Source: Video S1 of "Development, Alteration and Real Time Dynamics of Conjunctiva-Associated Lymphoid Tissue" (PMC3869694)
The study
The authors use a BALB/c mouse model to study conjunctiva-associated lymphoid tissue (CALT) in the nictitating membrane of the eye: its development, response to topical antigen, particle uptake and cell behaviour.

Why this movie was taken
To view CALT in a living, anaesthetised, ventilated mouse. CALT was induced beforehand by repeated topical antigen with cholera toxin B; imaging was 3 days after the last dose. Single greyscale panel, a 2D two-photon time series of tissue autofluorescence (710-730 nm excitation, 380-530 nm detection), without cell-type-specific labels. The bright band at the top is epithelium, with a large lymphoid follicle below it and a large dark vessel on each side (presumed lymphatics). Bright white dots are fluorescent microspheres applied to the eye surface. Late arrows labelled "FDC's" mark cells the authors call follicular dendritic cells. 82 frames, roughly 4.3 s apart judging from the printed clock, 0 to 5 min 50 s. No scale bar.

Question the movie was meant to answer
How do the cells in and around the follicle behave over several minutes, and where are the microspheres located?

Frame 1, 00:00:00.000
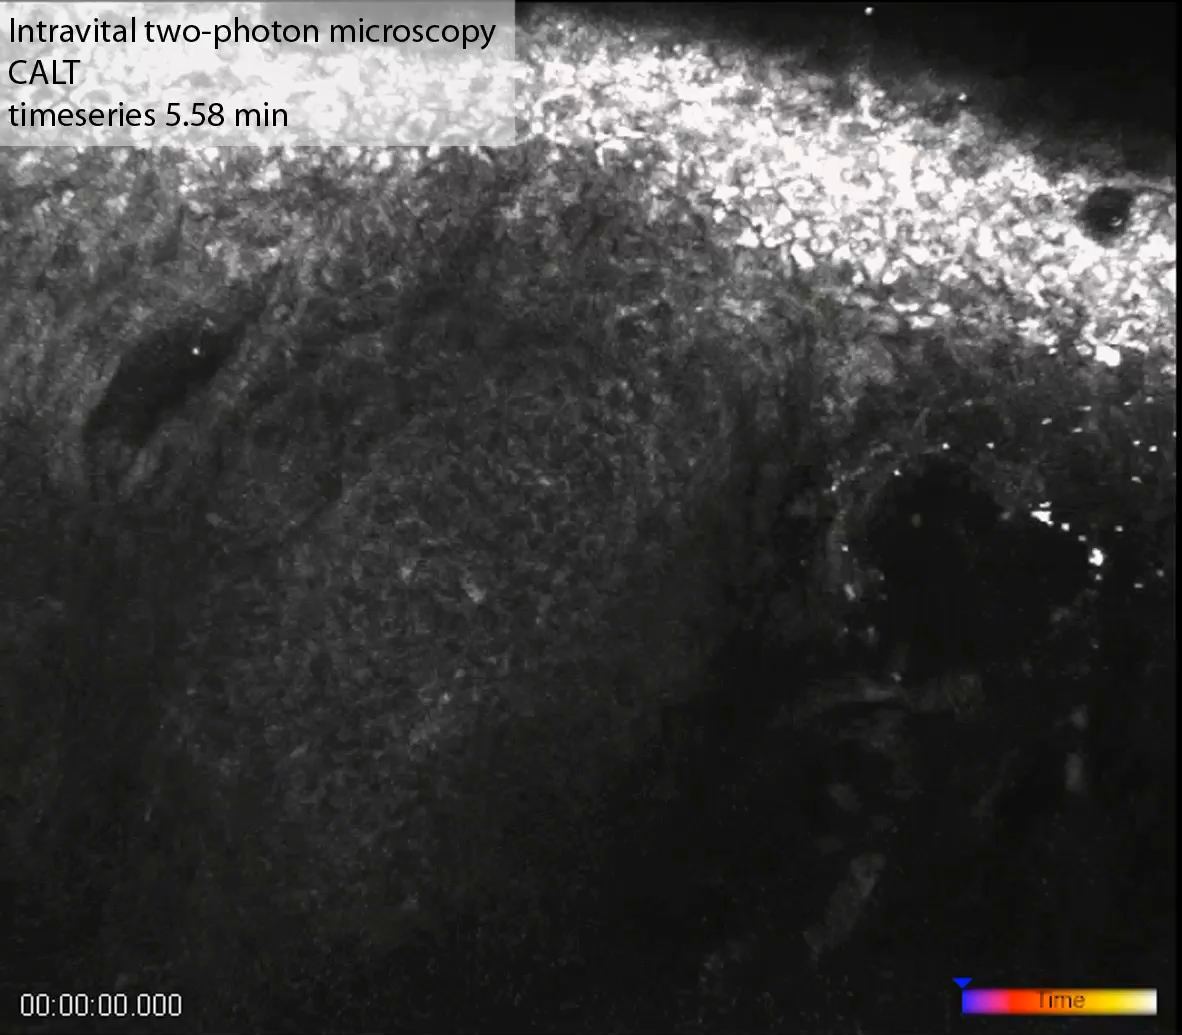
Conjunctiva-associated lymphoid tissue samples antigen at the eye surface: epithelium faces the tears, and a B-cell-rich follicle beneath it can mount a local response. Repeated antigen with cholera toxin B has already built this follicle, so the movie probes how an established one behaves, not how it forms. In such follicles, lymphocytes typically crawl through a stromal network that includes follicular dendritic cells, which hold antigen for B cells, while lymphatics drain fluid and cells toward lymph nodes.

With no labels, contrast comes from the cells' own metabolism, probably mostly NAD(P)H. The epithelial cells are brightest, many with dark centres that are likely nuclei, consistent with abundant metabolically active cytoplasm. The follicle is a dim, finely grained mass, as expected of packed lymphocytes with little cytoplasm, though signal loss with depth also dims it. A few brighter cells inside it could be stromal cells or phagocytes.

Microspheres already lie below the epithelium, clustered along the rim of one presumed lymphatic and scattered nearby, with a single bright spot in the other; few, if any, are evident in the follicle. Particles have therefore probably crossed the barrier before filming, but one frame cannot show whether cells carried them, or whether anything is moving.

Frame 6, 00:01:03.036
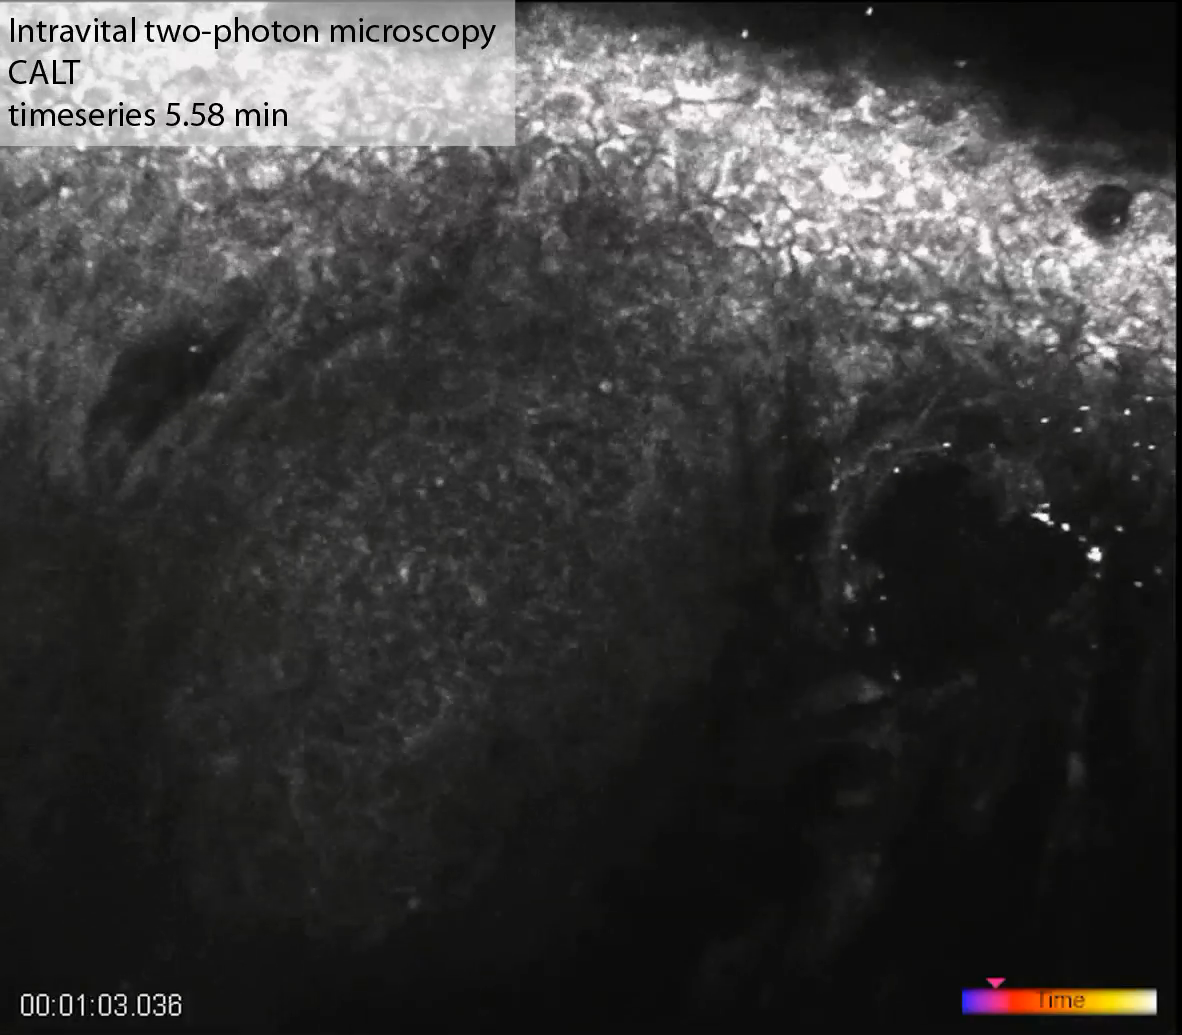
The microspheres beneath the epithelium are mostly held in place rather than flowing. The clusters and chain along the rim of the presumed lymphatic keep nearly the same arrangement for a minute, and the lone spot in the other vessel also stays put, near its wall. Free particles in moving lymph would have been swept away, so these are probably stuck to the wall or matrix, or held by slow or resting phagocytes.

Inside the follicle, the fine cellular grain rearranges while at least one brighter cell near the centre stays in place. This fits motile lymphocytes around anchored stroma: in lymph nodes, B cells crawl about 6 µm per minute, roughly a cell diameter over this interval. No single track is clear enough to prove it.

The epithelium looks dimmer, with different cell outlines, but a slight change in imaging depth could explain that and some of the follicle's change, so I would not infer a metabolic shift.

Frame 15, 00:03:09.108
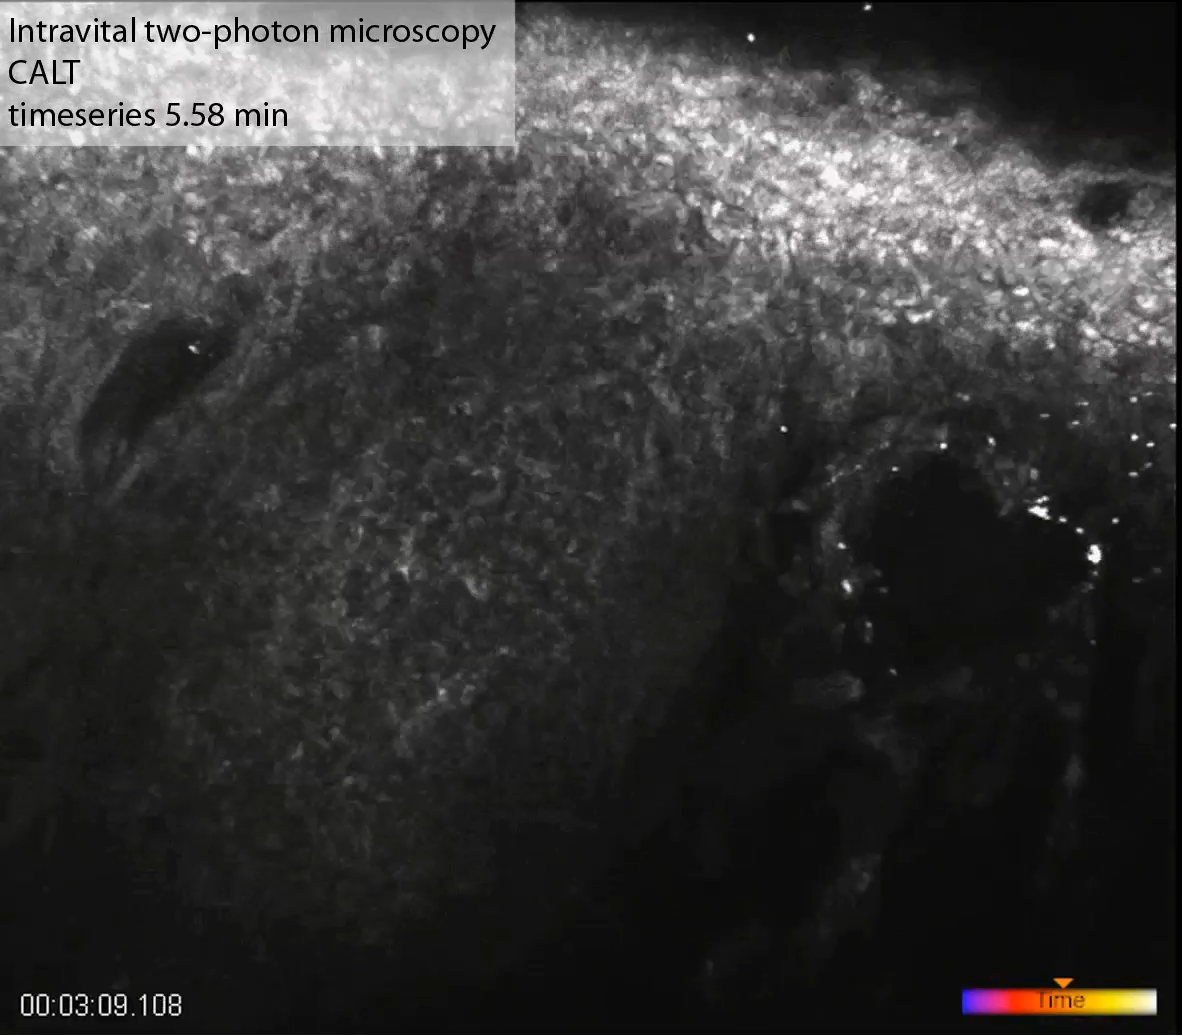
The follicle now shows two kinds of behaviour more clearly: a few brighter, irregular cells hold their positions while the fine grain between them keeps changing. Of the two near the centre, one stays bright throughout and its neighbour weakens around 1:31, then becomes distinct again in the same place; others below them sharpen and stay put. That fits lymphocytes moving through an anchored framework. The stationary cells could be follicular dendritic cells, whose fixed processes display antigen to passing B cells, but macrophages that have engulfed dying lymphocytes can also be autofluorescent and slow. Brightness alone cannot separate them.

Microspheres stay along the presumed lymphatic wall after two more minutes, strengthening the case for retention. A spot between this vessel and the follicle brightens gradually in place from about 1:45, with no approach, so a bead entering the focal plane is likelier than one carried in by a cell. The small epithelial cavity becomes shallower, with a partial reversal near 2:41, which suggests focal movement, so the newly distinct follicular cells need not have arrived or become more active.

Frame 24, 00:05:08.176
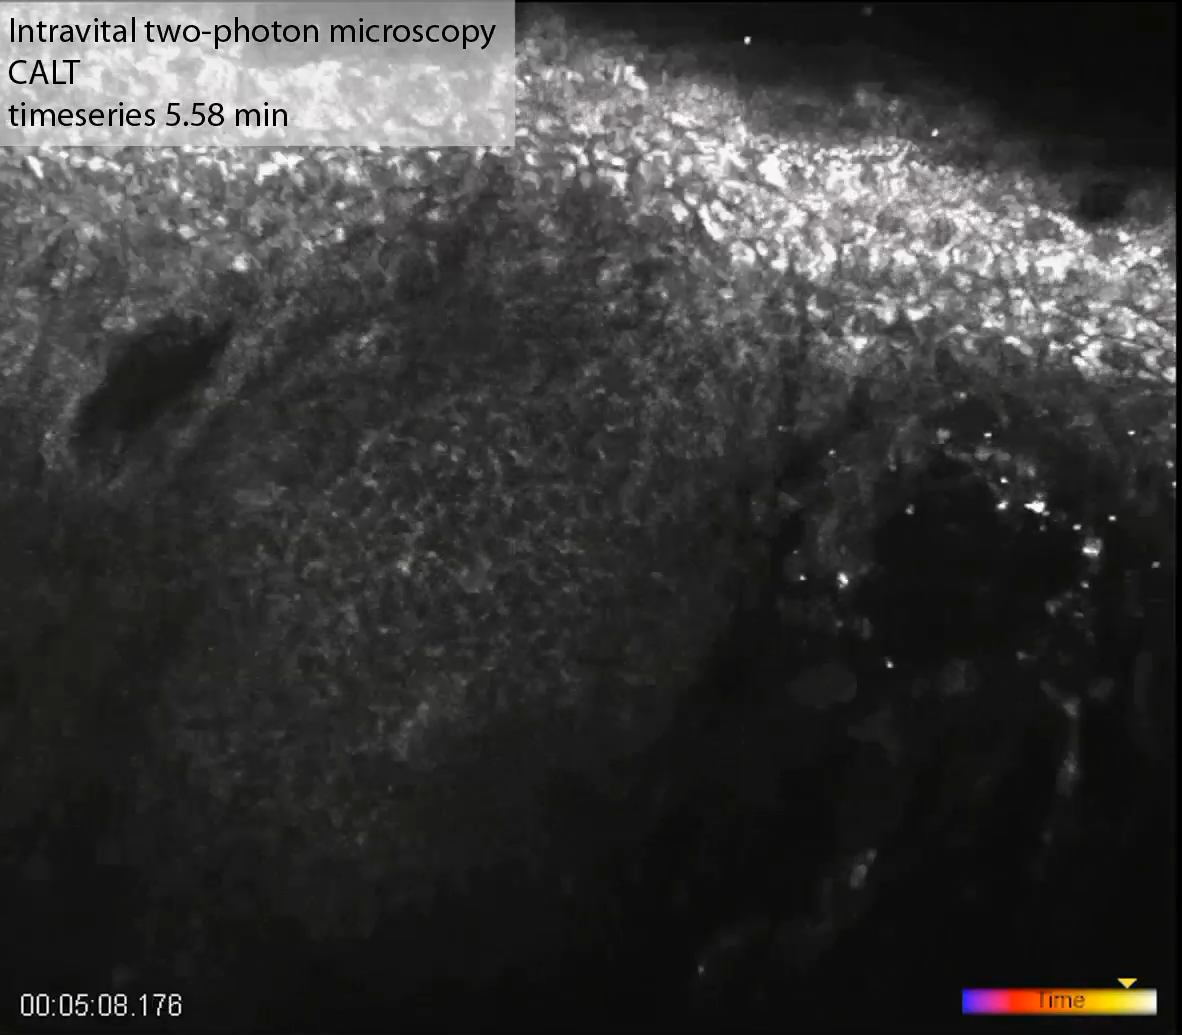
The follicle keeps its two-part behaviour for nearly two more minutes: the brighter cells near its centre hold position while the finer lymphocyte-like texture around them changes. The left of the two can still be recognised clearly at the end and the right more faintly, despite an abrupt change of view, so anchored stroma or resting phagocytes remain the best reading.

The final change is probably tissue movement, not a cellular response. Between 4:54 and 5:08 the epithelial cells become sharply outlined and their cavity loses its clear rim. The lone microsphere in one presumed lymphatic, already dimmer by 4:54, falls to a faint trace at nearly the same site, and spheres along the other vessel change brightness while the main clusters stay recognisable. Separate tissues changing together fits a shift to a neighbouring plane, perhaps from breathing or a small slip. The microspheres therefore need not have been released into lymph, and the rounded bodies now visible below that vessel need not have migrated in.

The cavity widened and narrowed again before this, so the focal plane was moving back and forth. The spot between vessel and follicle likewise dimmed and brightened in place, which weakens the case for cell-carried delivery.

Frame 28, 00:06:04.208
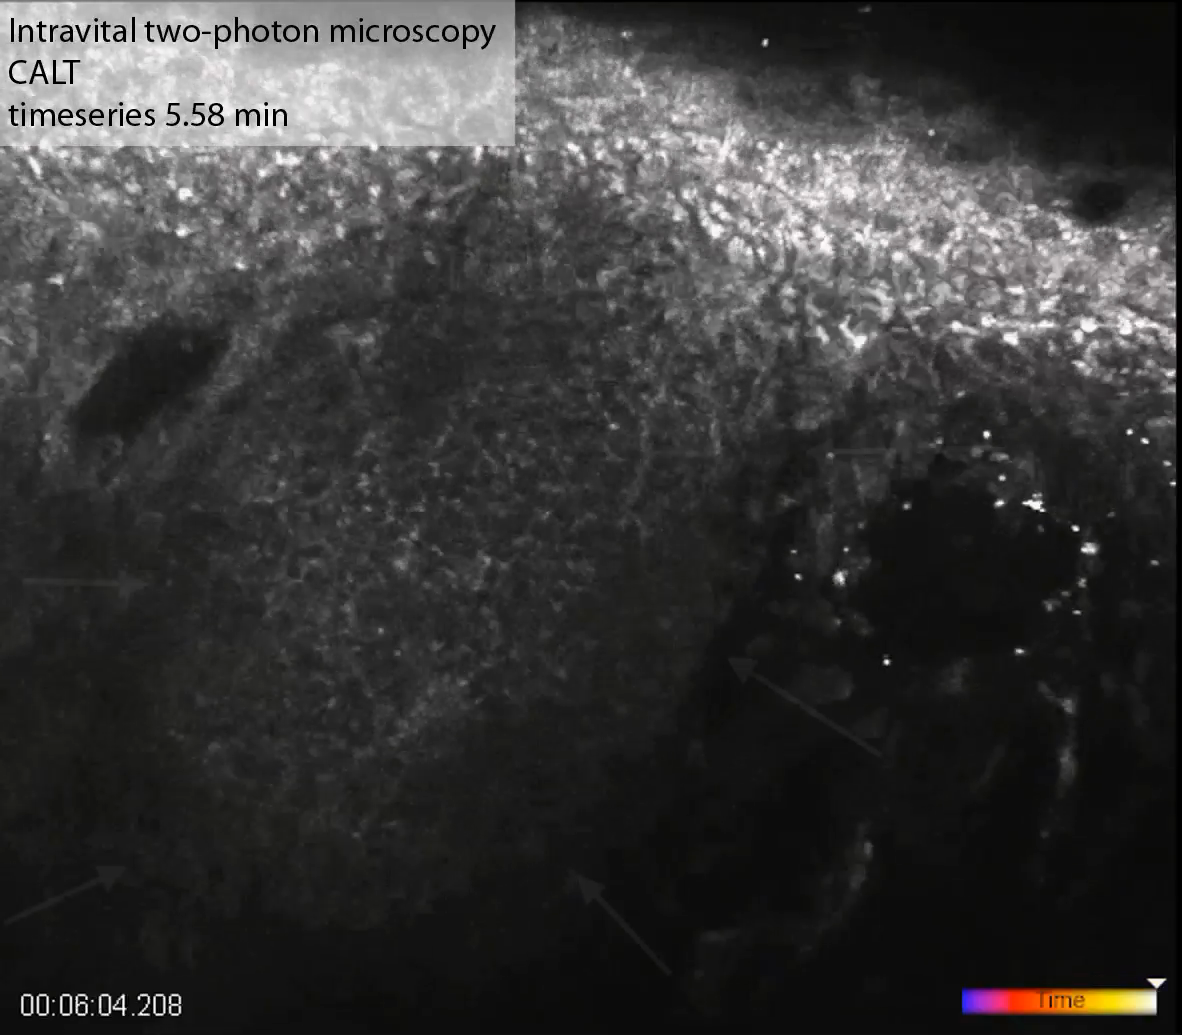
The follicle remains a compact, persistent domain while its fine cellular texture keeps changing, consistent with lymphocytes moving within a stable framework. An elongated brighter strand in its lower part stays recognisable for most of this minute and could be a stromal process, though a small vessel or matrix fibre would look similar. The arrows now fading in mark the follicle's margin and do not show a new cellular event.

The microspheres give the clearest result: after the earlier plane shift, the main clusters and chain along the presumed lymphatic rim hold nearly the same arrangement until the end. A spot within that vessel's dark lumen disappears by 5:36 and returns by 5:50 at almost the same place, so it was probably out of focus rather than flowing past. This supports retention by the wall, matrix or slow phagocytes over release into flowing lymph. One compact bright spot stands out in the upper follicle only at 6:04, too briefly to tell a microsphere from a bright cell; otherwise none is evident within the follicle.

The epithelial cavity reopens early and the cell pattern keeps changing between frames, which fits continuing tissue movement better than epithelial remodelling.

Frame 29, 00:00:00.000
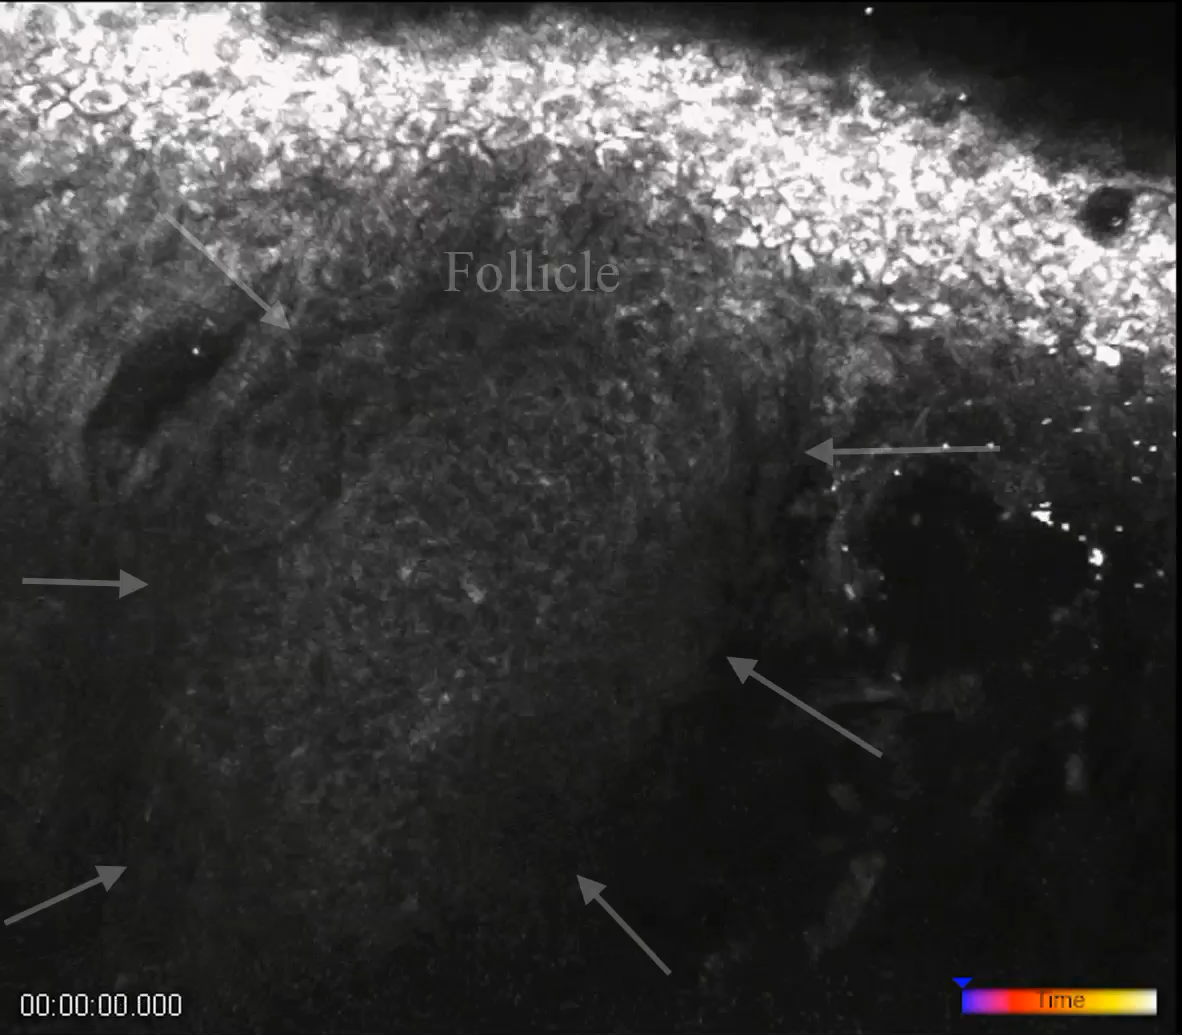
The clock has returned to zero, so the follicle has not reverted to an earlier state: the recording is being replayed, now with the label and arrows outlining the follicle beneath the epithelium. Its useful evidence is the net change over six minutes.

The follicle and both presumed lymphatics occupy nearly the same places at start and end, so the tissue's architecture is stable while cells probably move within it. A faint brighter patch low in the follicle lies where the elongated strand appears later, consistent with fixed stroma, but the meshwork is clearer at the end and a depth change could account for that.

The two main microsphere clusters on the far rim of the larger vessel are recognisable at both times, so retention fits better than release. The lone sphere in the smaller vessel is bright at the start; at 6:04 only a faint trace remains at nearly the same site beside the wall, as expected if it left focus rather than drifted off. A dim spot in the larger vessel's lumen at the start also matches the brighter one seen there at the end. The epithelium's sharper, brighter cells at the start need not mean higher metabolism.

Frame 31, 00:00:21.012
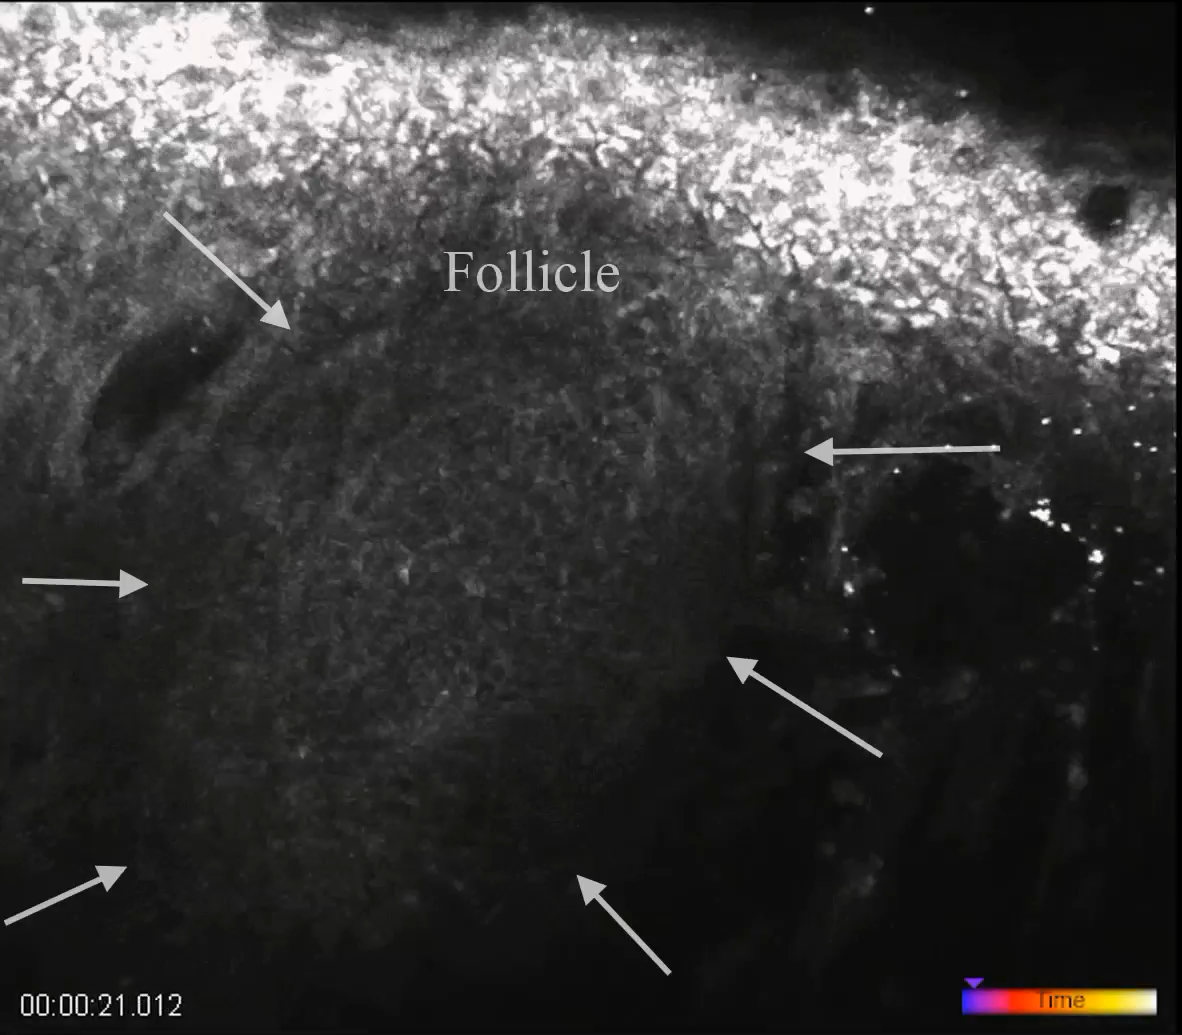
The follicle's fine cellular texture changes markedly within 21 seconds, more than the tissues around it. The epithelium and the edge of the smaller presumed lymphatic keep most of their pattern over the same interval while the follicular grain keeps only about half. Some of the change is tissue movement, because the epithelial cells, bound to their neighbours, alter slightly and their cavity shifts too. Crawling could still supply much of the rest. At the roughly 6 µm per minute measured for B cells in lymph nodes, a cell would cover about 2 µm, and since the visible grain is finer than a whole cell, a move of that size could rearrange it. Single cells are hard to follow by eye, so this supports lymphocyte motility without giving a speed.

The two brighter cells near the follicle's centre keep their places, one of them fading, as expected of anchored cells sliding partly out of focus. Microspheres along the presumed lymphatic's far rim also stay put. The lone sphere in the other vessel dims but barely moves, which argues against brisk lymph flow carrying it.

